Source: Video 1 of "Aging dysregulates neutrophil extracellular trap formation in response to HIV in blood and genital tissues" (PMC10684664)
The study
The authors expose neutrophils from women's blood and genital tissues to HIV-like particles, film the release of neutrophil extracellular traps (NETs, extracellular DNA fibres), and test which signals are involved and whether ageing matters.

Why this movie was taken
It belongs to the tests of TLR8, an endosomal RNA sensor. Purified human blood neutrophils were probably pre-incubated for 1 h with the TLR8 inhibitor CU-CPT9a (5 µM), then given GFP-labelled, non-infectious HIV particles (5000 per cell). It is not certain that this field is the inhibitor-treated one. Single panel, transmitted light plus fluorescence, IncuCyte, 10x, 37°C. Red: Cytotox, labelling extracellular DNA and cells with damaged membranes. Green: HIV particles, detectable only when many accumulate. The authors score extracellular red-green overlap as NETs and exclude small round intracellular signal. Printed clock 0 to 2 h, about 4 min per frame; scale bar 400 µm, field 1.57 x 1.15 mm.

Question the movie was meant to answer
Under this treatment, do NETs with HIV particles appear during the 2 h, and if so when and how many?

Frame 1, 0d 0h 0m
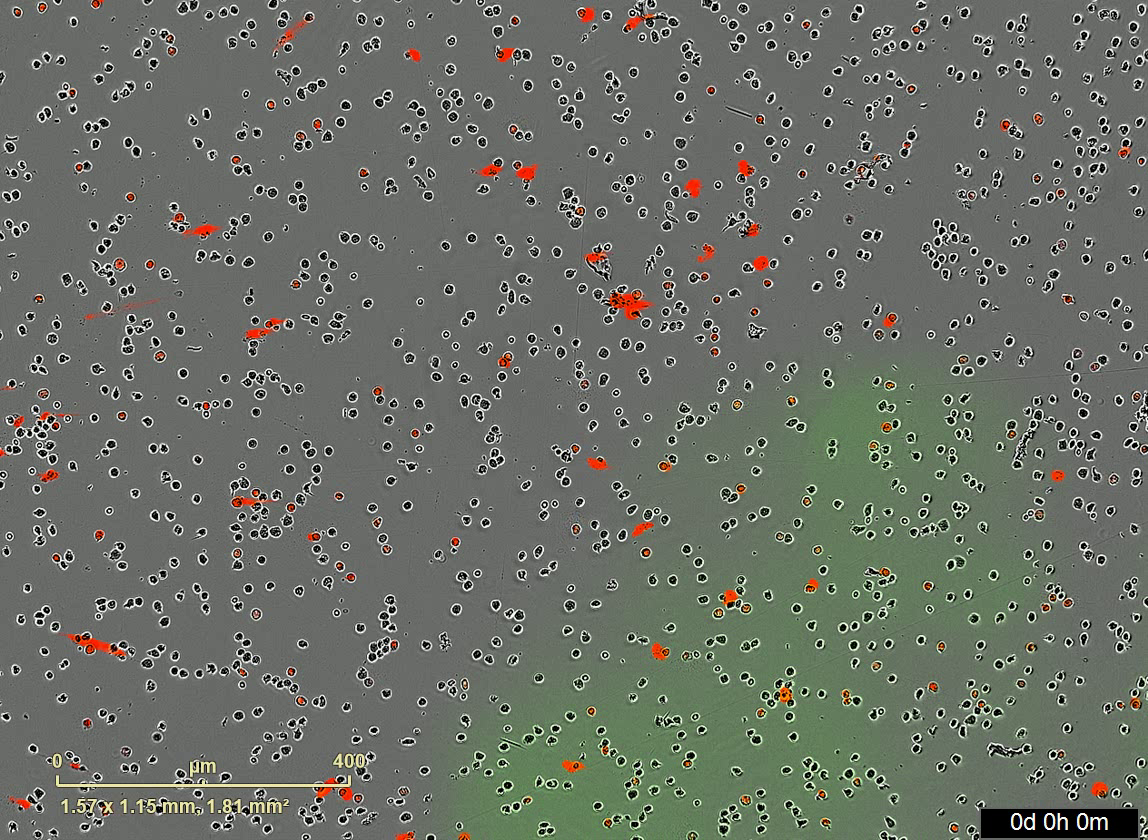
Human blood neutrophils are settled here as short-lived innate cells that can engulf microbes, degranulate or expel decondensed chromatin coated with granule proteins, forming a NET that can bind virions. In the pathway under test, HIV-like particles are taken up into endosomes, where TLR8 can sense viral RNA and signal through MyD88. CU-CPT9a holds TLR8 in its resting form, so if this field is the treated one, it asks whether NETs still form when that sensor is silenced.

At time zero, most of the many hundreds of neutrophils are round, separate or loosely clustered, and exclude Cytotox, so their membranes are intact. A minority carry small round Cytotox signal within the cell outline, indicating membrane-compromised cells rather than NETs. A few dozen larger patches and streaks extend beyond single cells, so extracellular DNA is already present. It probably came from cells damaged during purification or from spontaneous or very early release; the drawn-out strands may have been stretched by fluid flow.

The GFP signal is a broad haze over one region, not concentrated on DNA, and probably reflects unmixed particles or uneven background. Overlap inside it is therefore weak evidence of capture. These patches set the baseline that new NETs must exceed.

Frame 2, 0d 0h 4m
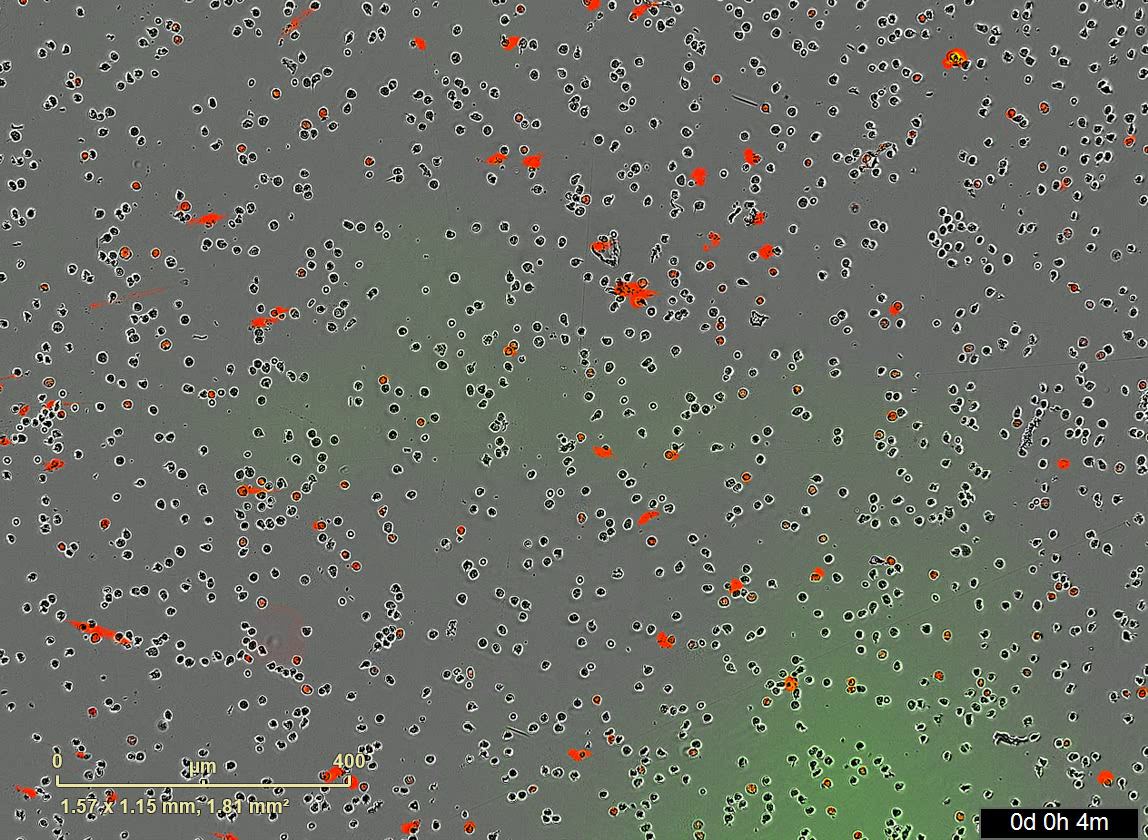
The neutrophils have mostly not responded yet: nearly all remain round, exclude Cytotox and hold their places, with a typical shift of only about 2 µm, and most of the DNA patches present at the start keep their size. Those patches are therefore material left from before filming rather than NETs caught mid-expansion.

One new candidate appears near the upper right edge, where a compact Cytotox-positive mass about 30 µm across, wider than a single neutrophil, has a core that also carries GFP signal. It could be a neutrophil that released chromatin and trapped particles within minutes. Rapid NET release on that timescale is known from other stimuli, but a pre-formed DNA-particle clump settling from the medium would look the same. Settling is a real alternative, because another Cytotox-positive body is visibly afloat: a very faint, even disc about 70 µm across with a blurred core hangs over intact neutrophils in the lower left, where nothing showed 4 minutes ago. If the compact mass is real release, it should persist or spread.

The GFP haze has drifted and re-formed, fading in places and reaching new areas while the cells beneath stay put. This favours suspended, still-mixing particles over fixed uneven background, and it does not show uptake by the neutrophils.

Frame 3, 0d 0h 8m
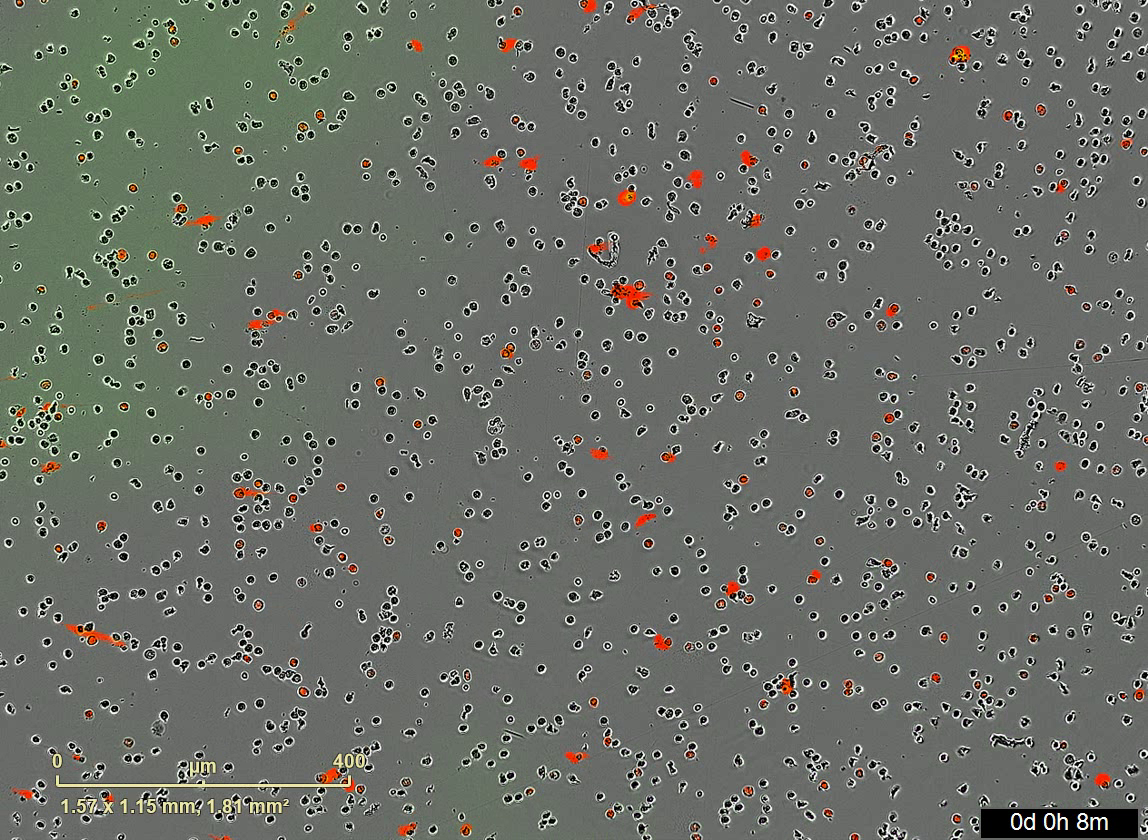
A second DNA-particle candidate has appeared among the neutrophils in the upper middle of the field: a compact Cytotox-positive mass with a GFP-bearing core, where no matching patch was visible 4 minutes earlier. It could be chromatin expelled since then, but no swelling or permeabilising cell was caught at that spot first, so a DNA-particle clump settling from the medium fits at least as well. The faint Cytotox-bearing body seen afloat at 4 minutes has also left its place. The earlier candidate near the upper right persists without spreading. It has come into sharper focus and shifted slightly relative to its neighbours, as a body still settling would.

The GFP haze has left the lower right and now lies over the upper left. Neutrophils and DNA it covered keep little visible GFP, so their apparent overlap came mostly from particles suspended above, not stable capture. The starting DNA patches have begun to pale, by roughly 15% in total. Neutrophils have not gathered at them: the group around one patch in the lower right was already there at time zero. A few cells elsewhere have become irregular, and about 3% have moved more than 8 µm in 4 minutes, so some are probably beginning to crawl. Most remain intact and exclude Cytotox.

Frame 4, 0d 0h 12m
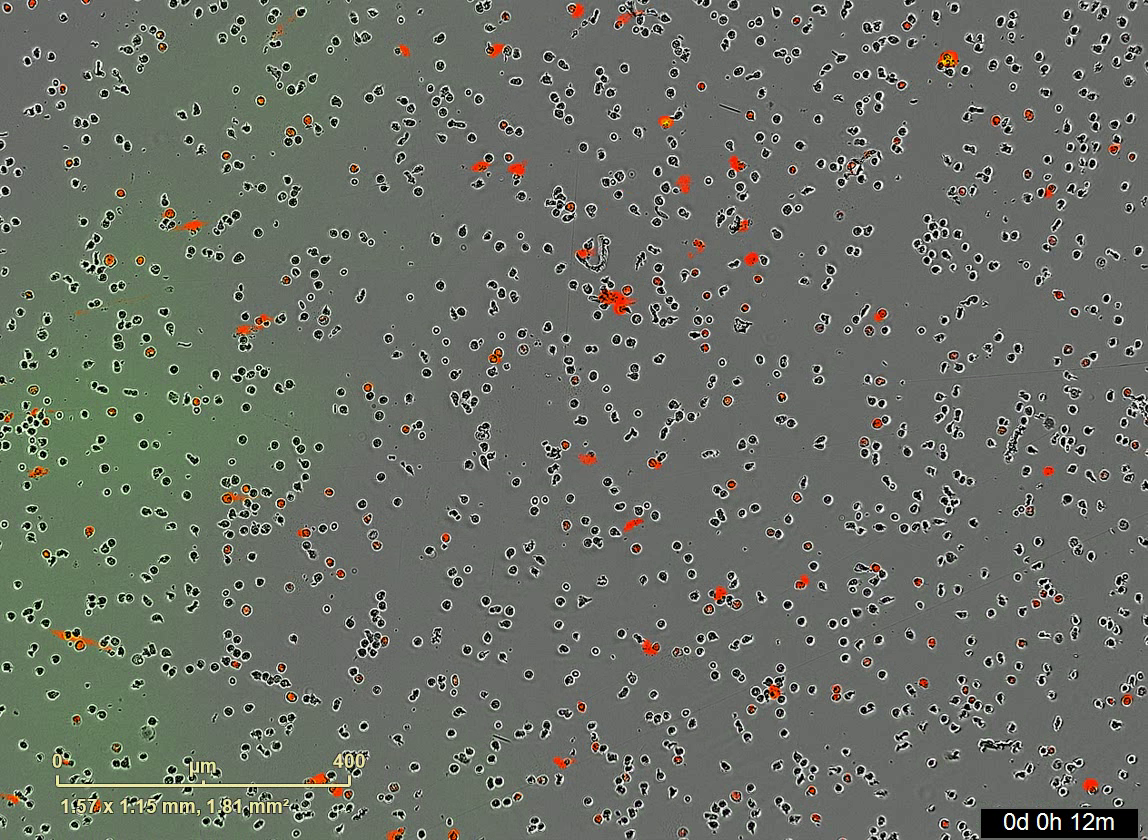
The second DNA-particle candidate now looks like a floating clump rather than a NET released in place. Its spot among the upper-middle neutrophils is empty, and a similar compact Cytotox-positive mass with a GFP-bearing core lies roughly 130 µm away, toward the upper edge. Neighbouring cells show only the small shift shared by the whole field. One drifting clump is the simplest reading, though the loss of one and arrival of another cannot be excluded at 4-minute spacing. The first candidate keeps its size and has stayed with its neighbours, so it may be settling onto the surface, but it shows no chromatin spreading.

More neutrophils are teardrop-shaped or have short protrusions: about one in six is clearly elongated, against one in ten at the start. Most have barely moved, and about 4% shifted more than 8 µm in the last 4 minutes. They are probably adhering and polarising, a sign of activation that does not by itself mean NETosis. The suspended GFP haze now extends down the left side and tints an old DNA streak, but this is not new capture. The streak itself is losing Cytotox signal, about a quarter of it in 4 minutes, and DNA outside the haze is fading too. I see no clear new NET release.

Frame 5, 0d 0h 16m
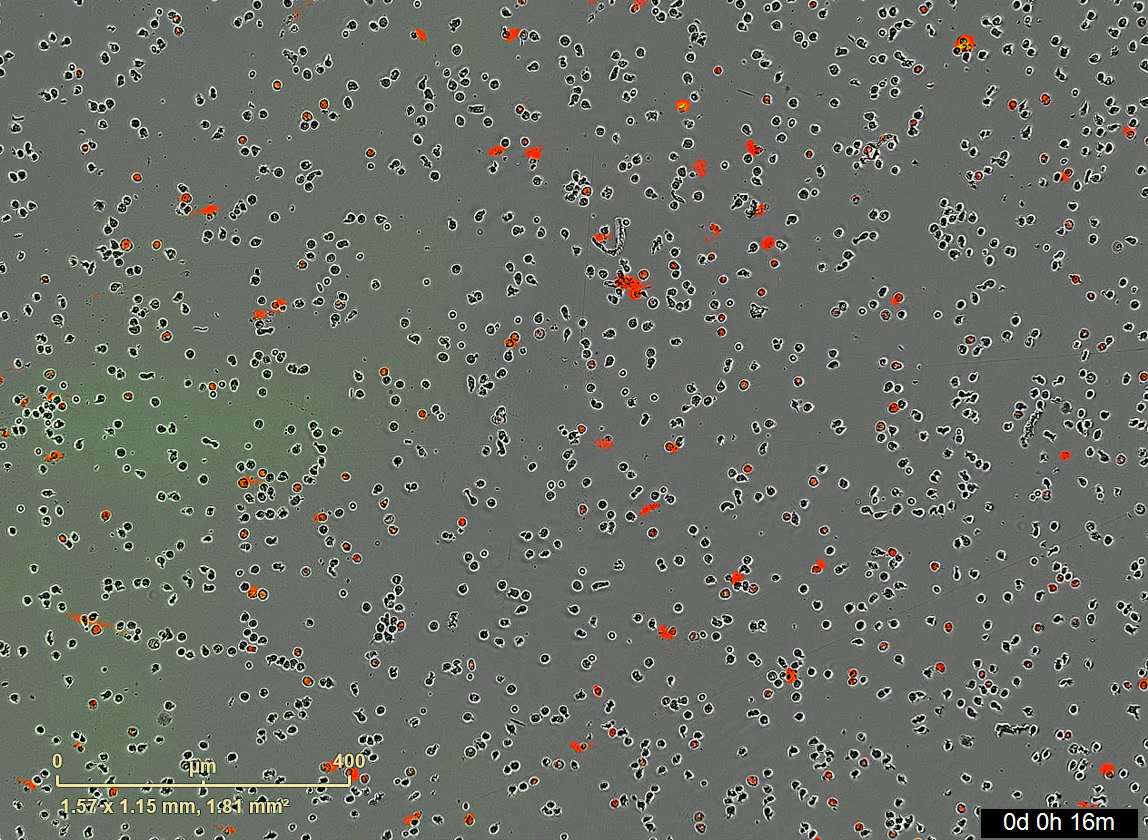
The neutrophils are still mainly adhering and polarising, with no NET release visible in place. More cells are lobed, elongated or drawn to a point. In the upper middle, a group surrounds one Cytotox-positive cell, but it was already there at time zero with about as many members. Its cells reshape against the dying one and no clear gain in number follows, so it is not evidence of recruitment.

A new Cytotox-rich body about 20 µm across now sits in the lower left, between an intact neutrophil and a cell that was already permeabilised. That gap was empty 4 minutes ago and both neighbours remain, so neither burst to make it. The body has a granular, cell-sized part with a smooth Cytotox-positive cap and no distinct GFP-bearing core. It lies about 60 µm from where a faint Cytotox-bearing body floated at 4 minutes, so it is probably a dead or DNA-shedding cell that drifted in, though the link between the two is a guess.

Both DNA-particle candidates keep their compact shape and GFP-bearing core and move only with their neighbours, so the second has probably settled. The older DNA is being lost: the starting patches keep about two-thirds of their Cytotox signal and the streak at the left about 40%, while permeabilised cells keep nearly all of theirs. DNA seen only at the left and lower margins has come into view with a shift of the field.

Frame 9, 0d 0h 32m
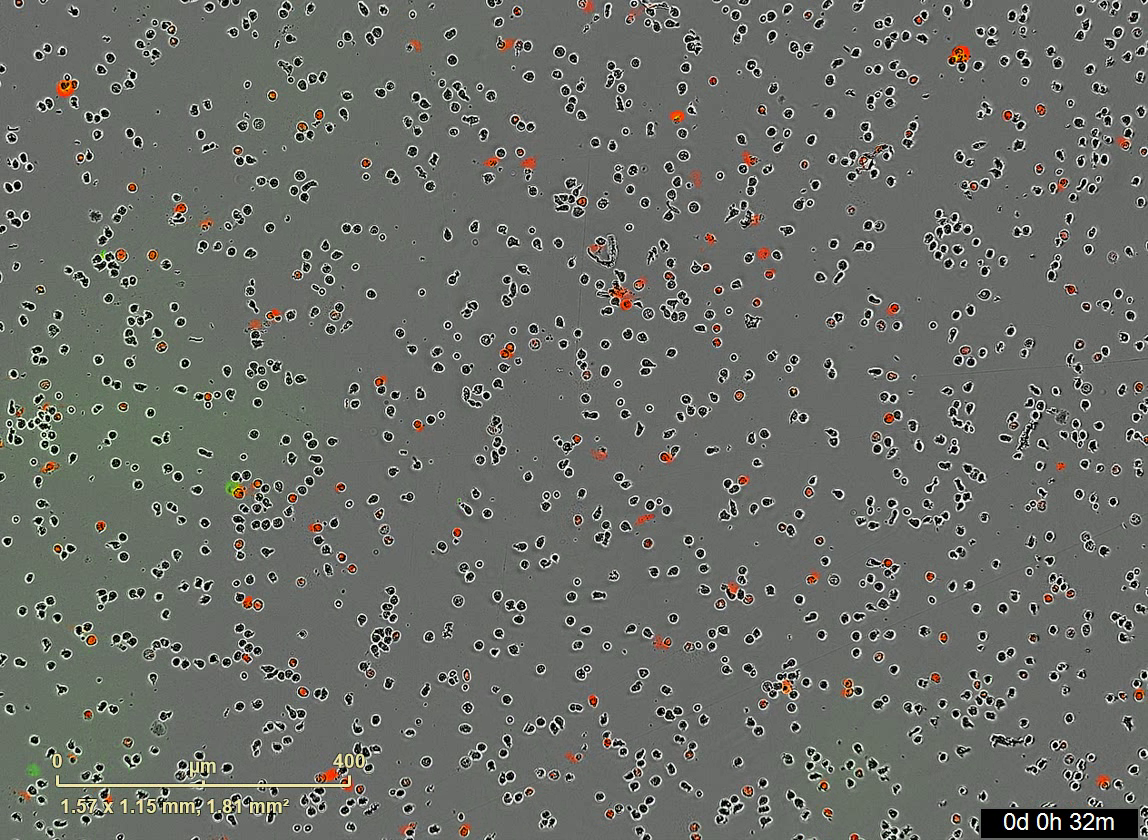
The early extracellular DNA is being lost while the neutrophils quieten. The patches present at the start now hold about 40% of their Cytotox signal, and the streak at the left has faded until little beyond its Cytotox-positive cells remains. Round permeabilised cells still hold about 90%, so general dye loss or a focus change does not explain it. Nuclease digestion, which clears NETs elsewhere (PMC10002918), dispersal, or uptake by adjacent neutrophils each could. The number of neutrophils beside the large upper-middle patch has not risen, so none need have been recruited to clear it. A count at one time would miss this turnover.

The bout of crawling is already subsiding. Clearly elongated cells peak at about one in five near 24 minutes and then fall to about 15%, and only about 1% of cells now move more than 8 µm in 4 minutes, against 3 to 4% earlier. Activation was therefore brief and ended without visible NETosis.

A compact Cytotox-positive mass with GFP signal in it appears in the upper left only in the last 4 minutes, resembling the two persistent candidates. With no precursor cell seen permeabilising there, an arriving clump remains as likely as a NET. The haze is thinning while discrete GFP clumps come and go, suggesting particle aggregation. One now touches an old DNA-bearing cell, a possible capture that must persist to count.

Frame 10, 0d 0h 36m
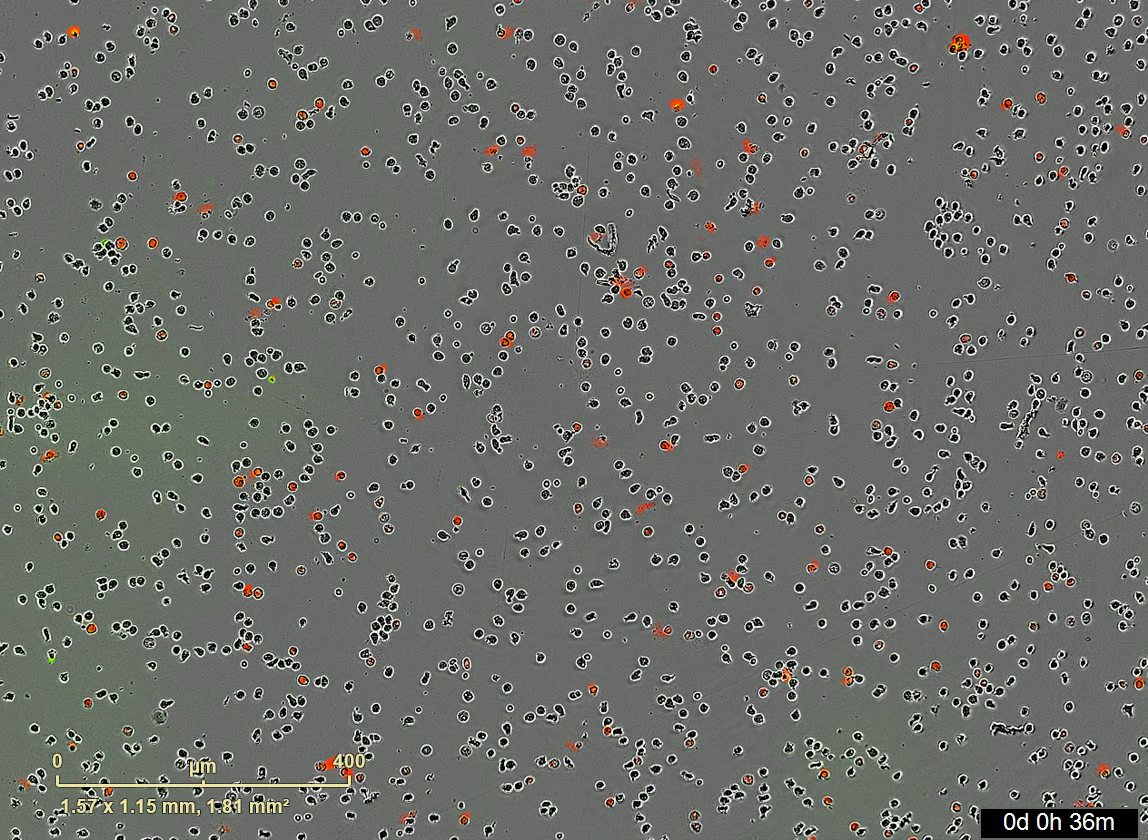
The neutrophils still show no clear new NET release, and two possible DNA-particle events from the last note have not held up. The compact Cytotox-positive mass with GFP signal in the upper left is gone from its spot. A smaller, similar one lies about 60 µm away toward the upper edge, while the neutrophils around it show only the shift of the whole field. This is most simply the same clump, drifting and perhaps turning or moving out of focus, rather than chromatin anchored to a dying neutrophil. The two older candidates still move only with their neighbours, without spreading.

The GFP clump touching a DNA-bearing cell on the left has left it, though the cell remains Cytotox-positive, so that contact was not stable capture. Other small GFP clumps have appeared elsewhere, consistent with mobile particle aggregates. One, about 12 µm across, also carries Cytotox signal and lies beside intact neutrophils, not inside them.

The old DNA patches keep fading at the pace seen so far, losing roughly an eighth of what remains every 4 minutes. Such a steady proportional loss would fit digestion or dispersal better than single detachment events. The neutrophils beside the large upper-middle patch are no more numerous than at the start. About one cell in six is elongated, and most still exclude Cytotox.

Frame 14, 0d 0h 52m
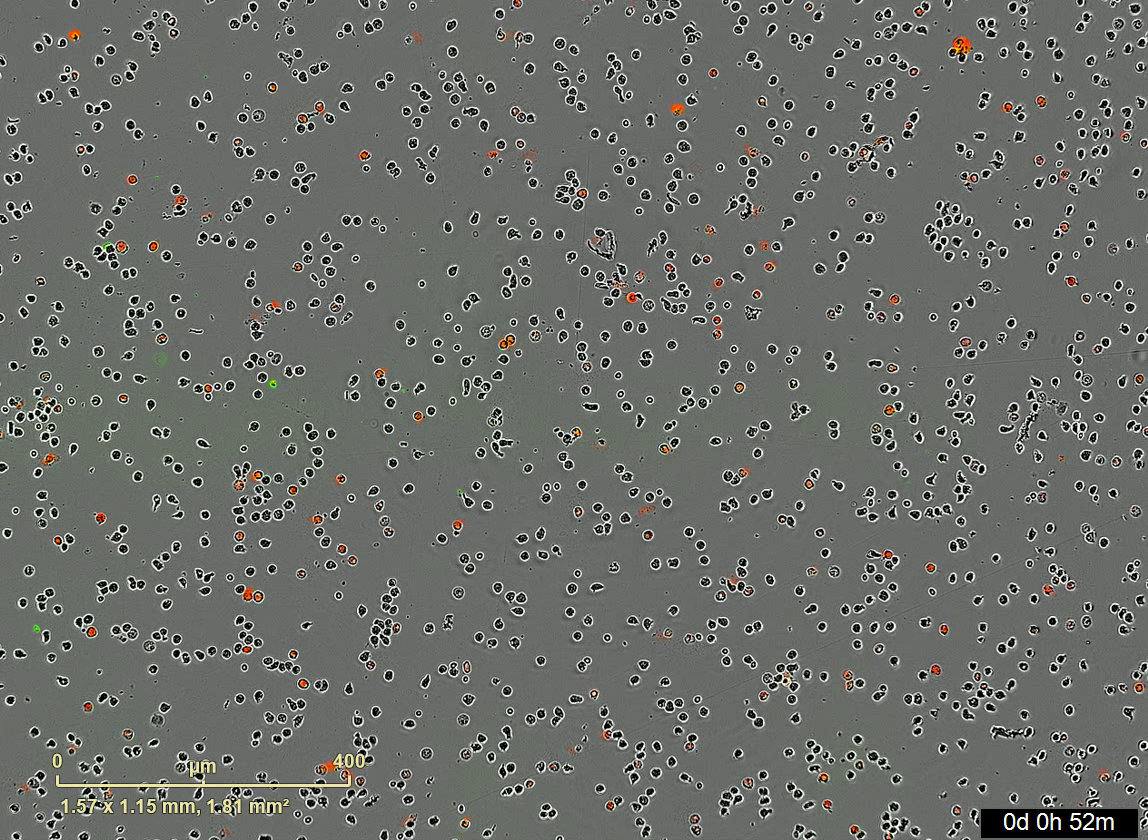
The neutrophils still show no clear new NET release, and the early extracellular DNA has largely disappeared. The starting patches now carry about 15% of their Cytotox signal, and the large upper-middle patch has faded steadily to about the same level, leaving mainly one Cytotox-positive cell beside the same neighbours. Permeabilised cells that began equally bright keep about 70 to 75%, so general bleaching or focus cannot account for most of the loss. Nuclease digestion, dispersal or neutrophil uptake remain possible.

The upper-left DNA-particle clump has stopped drifting and now moves only with its neighbours, like the two older candidates. All three keep GFP signal without spreading, so they have probably stuck to the surface. A late snapshot could score them as NETs although no parent cell was seen releasing them.

The GFP haze is much thinner. One GFP clump at the lower left shifts by 40 minutes and then stays put beside a neutrophil, consistent with particle aggregates settling; uptake is not shown. The neutrophils themselves have become almost still: fewer than 1% move more than 8 µm in 4 minutes, and about one in seven is elongated. Most still exclude Cytotox.

